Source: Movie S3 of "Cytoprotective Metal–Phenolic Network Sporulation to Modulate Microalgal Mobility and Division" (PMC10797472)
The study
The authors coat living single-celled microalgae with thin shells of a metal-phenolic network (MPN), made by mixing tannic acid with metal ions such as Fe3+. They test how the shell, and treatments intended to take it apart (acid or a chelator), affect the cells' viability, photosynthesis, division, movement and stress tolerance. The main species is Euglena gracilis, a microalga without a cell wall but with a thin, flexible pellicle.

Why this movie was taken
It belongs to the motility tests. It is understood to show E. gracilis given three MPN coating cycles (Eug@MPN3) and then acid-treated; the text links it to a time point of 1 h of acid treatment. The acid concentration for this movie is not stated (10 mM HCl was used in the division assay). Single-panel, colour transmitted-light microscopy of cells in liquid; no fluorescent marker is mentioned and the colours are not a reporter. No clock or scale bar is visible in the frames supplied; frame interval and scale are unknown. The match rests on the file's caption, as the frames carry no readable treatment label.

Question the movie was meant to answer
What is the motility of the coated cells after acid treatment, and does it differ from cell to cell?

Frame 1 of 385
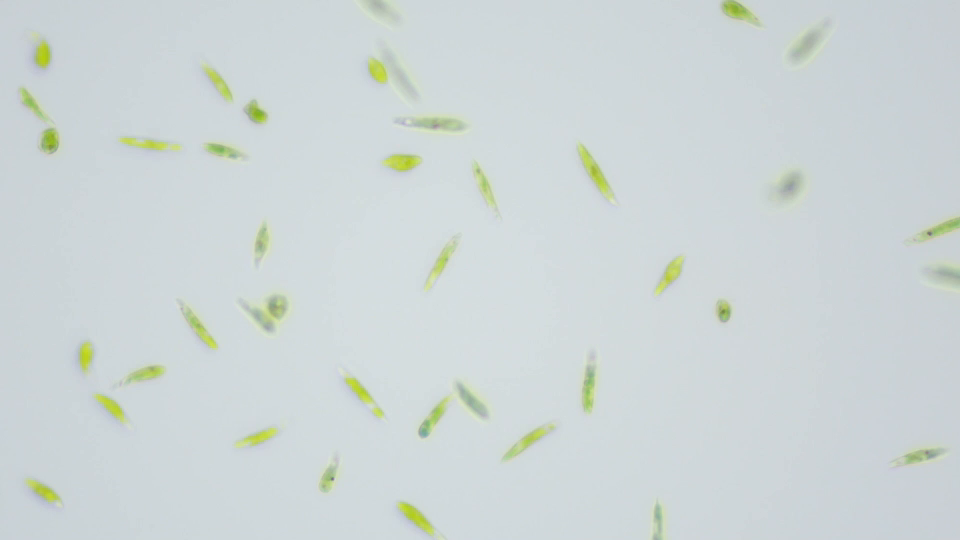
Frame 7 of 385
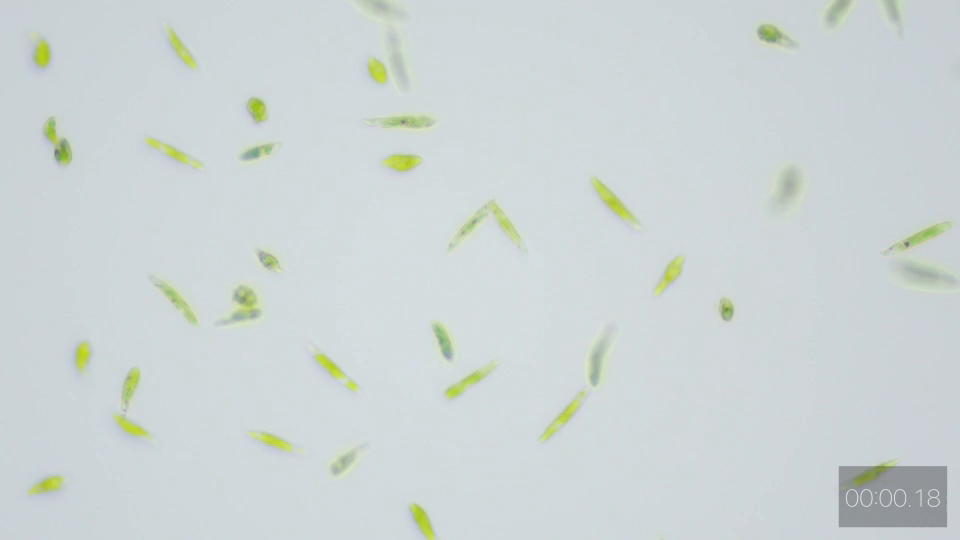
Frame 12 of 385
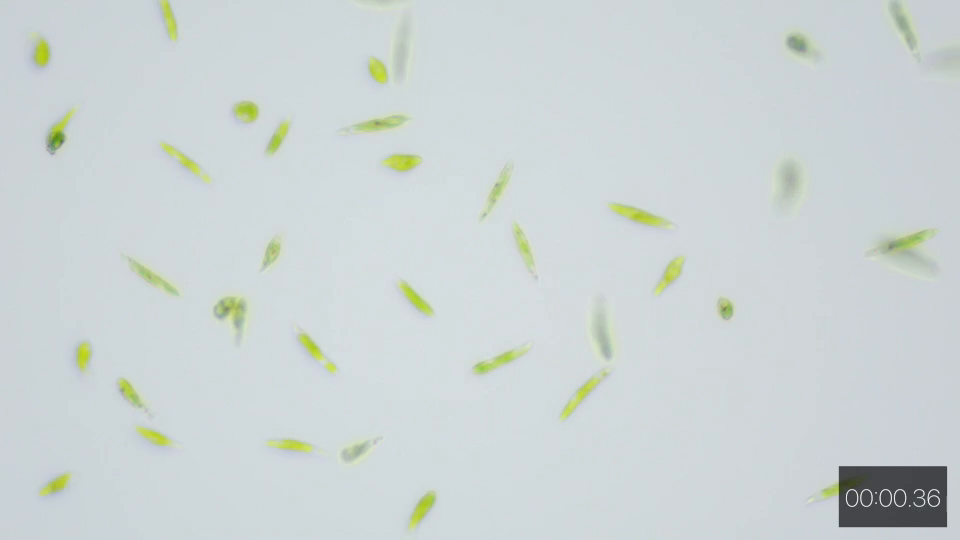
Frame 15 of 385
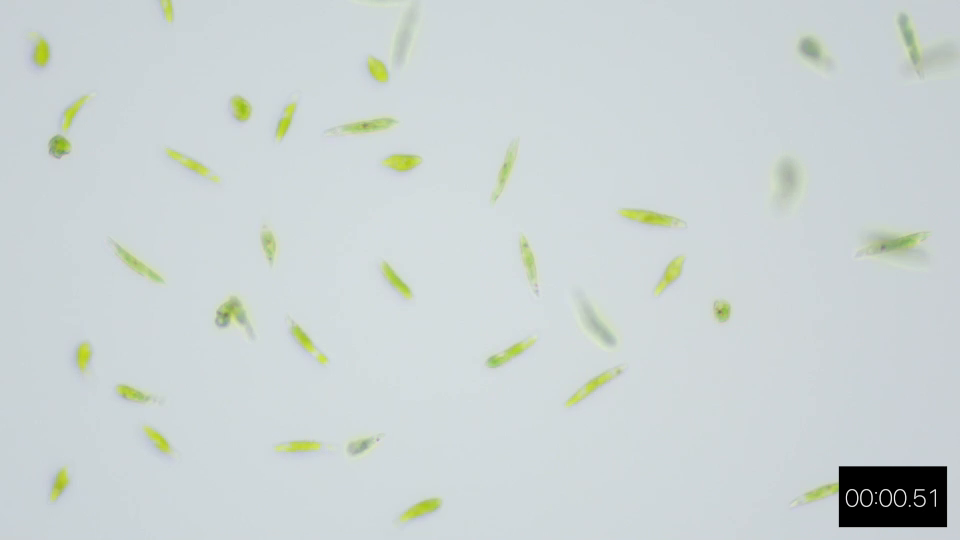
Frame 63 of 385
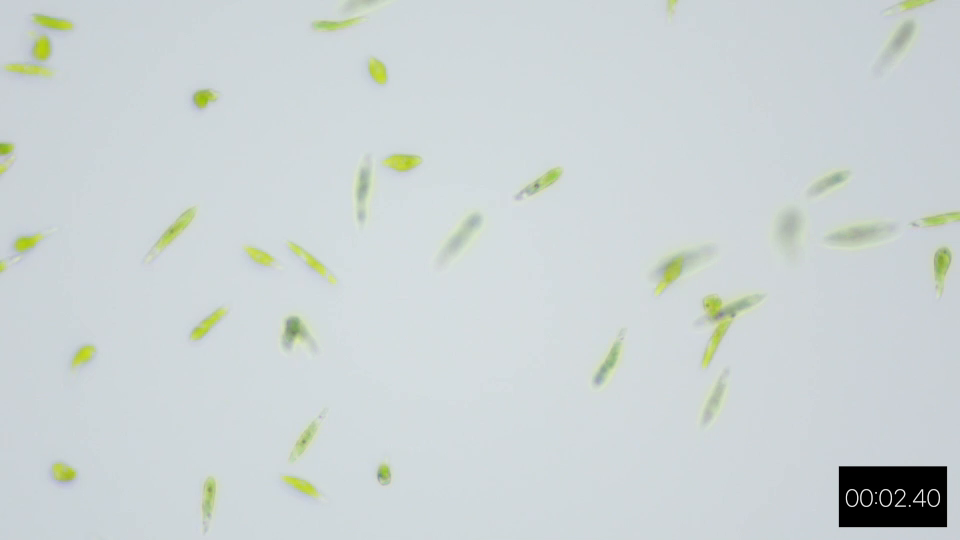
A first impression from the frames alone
A stationary rounded cell draws out step by step into a neck-bearing pear and then a near-spindle, possibly a late shell release or pellicle recovery caught live. Seen: the cell is rounded with a dark internal spot in frames 1-33, grows a point in frames 44-63, has a clear neck from about frame 88, and is a slender tapered body in frames 308-385, with little net travel. It thins as it lengthens, so tipping alone does not explain the whole course. Known: Euglena changes shape by sliding pellicle strips, and the study's coated cells are mostly round. Inference: this cell may be regaining pellicle freedom later than its neighbours. Ordinary metaboly of an adherent or acid-stressed cell would look similar.

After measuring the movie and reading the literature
A round Euglena unfolds, probably ordinary body wriggling
One round Euglena cell really does draw out into a necked pear and then a tapered body within about 6 seconds, but in the paper's own acid movie all 15 cells or cell clumps that could be followed longest went from long back to round 2 to 10 times, so this is probably ordinary euglenoid body movement and gives no sign of a late release from the artificial shell.

What could not be tested comes first: no movie shows uncoated cells in the same acid, the shell is unlabelled, and no reliable rate could be had for uncoated cells because automatic hits were mostly crossings. The cause of this cell's change is therefore inferred.

The change itself is real. The cell is first a compact ovoid to round body with a dark, probably eyespot, inclusion. It grows a point, a curved neck by frame 85-93, then a tapered body with a pale gap near its narrow tip. On clean frames length goes from 24-28 to 46-50 px and maximum width from 23 to 15 px while projected area stays near 390-480 px. A spindle tipping into view would not begin wider than it ends. Two attached cells keep their size to about 1.5 px, which excludes drift and focus.

Late shell release is not supported. Movie 2, filmed soon after acid, is the main comparison. All 15 tracks long enough to judge, of 88, return from elongated to round 2-10 times each, with length and width anticorrelated and a median period of 15.2 s. One or more of the 15 are probably merged cells. One cell seen closely makes the round, point, neck, pear, long, round series twice. A shell can be shed only once, so a neck does not by itself mark release. Speed also fits: at most 1.8 s in the target against a median of 2.4 s in Movie 2. In the main movie 2 of 5 attached cells change the other way, 31x18 to 23x22 px and 34x19 to 25x24 px. Cyclic passage between sphere and rod is the published description of euglenoid movement.

Some measurements go the other way. The target never becomes round again in the remaining 11.5 s, and only 3 of 15 Movie 2 tracks have so long an elongated run, so cycling is not shown in this cell. A second, curled cell opens in the same direction. Three of five attached cells show no clear reversal. Untreated coated cells show no width-confirmed change in 30 tracks, consistent with the shell holding shape. I put metaboly at 83%, stress recovery at 8% and late release at 5%.

The paper partly reports the phenomenon: Fig. 4a reads a round-necked-elongated series as disassembly, and Fig. S10 shows mixed shapes after 1 min; Fig. 2c shows the starting shapes. It does not describe this cell. One modest by-product: because shapes in Movie 2 cycle, elongation may show that a pellicle is free, but a snapshot of shape is a poor count of how many shells are gone. Labelled shells, with uncoated cells in the same acid, would decide it.

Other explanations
(a) Late shell release caught live, about 5%. FOR: coated cells in Movie 1 are rounded (median aspect ratio 1.3) with 0 width-confirmed transitions in 30 tracks; Fig. 4a reads a similar series as disassembly; one-way within 11.5 s. AGAINST: movie tied to 1 h of acid while the paper reports 97.1% disassembly by 60 s; no shell, fragment or opening visible; same shapes recur in Movie 2; 2 of 5 attached cells do the reverse. Not testable without a shell label. (b) One-way recovery from stress rounding, independent of a shell, about 8%. FOR: elongated state is held; a second round cell uncurls. AGAINST: 2 of 5 attached cells round up. Not cleanly separable from the main explanation. (c) Projection only, about 2%. AGAINST: width 23 to 15 px at near-constant area. Tilt explains frames 13-17. (d) Identity swap during crossings in frames 57-145, about 2%. AGAINST: the cell is seen between crossings at 85-113 with continuous position.

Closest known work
Nearest: PMC6283989 (EuMoBot, opened at keyword passages). Same: euglenoid movement runs from spherical to elongated rod with many intermediates, in repeating cycles. Differs: the animal shown is Eutreptiella, with no coating or acid. PMC10797472 (source, opened): same shape series in Fig. 4a and Movie 2, but seconds after acid and read as disassembly. PMC5589772 (opened at passages): E. gracilis from near-spherical to aspect ratio above 5, over hours. PMC10455851 (opened at passages): phenol makes non-motile spherical E. gracilis by 1 h; stress-rounding precedent. Left as new: only that one cell in a coated, acid-treated population did this at about 1 h, which adds little. Searches; the primary papers on pellicle mechanics did not come up, so the literature check is limited to what was indexed.

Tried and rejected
Automatic threshold-22 tracking of the target breaks at crossings and at the pale neck gap; replaced by hand-picked clean frames. Automatic round-to-long counts in the main movie (6) and uncoated cells (21) were rejected: the montages checked (7 tracks each) show almost only crossings or tilts. The same counter gives 115 and 108 in Movie 2, which may include merges, so the 15-track count is used instead; at least one of those 15 (area 941-1367 px, 2 returns, r -0.34) is probably more than one cell and a few others are large. Volume of revolution falls between round and long forms; it is biased by flattening, the neck gap and blur and was not used, though it does not support constant volume. A check's 60-100% rise time has a long tail and was replaced by the 1.4-to-2 crossing time.

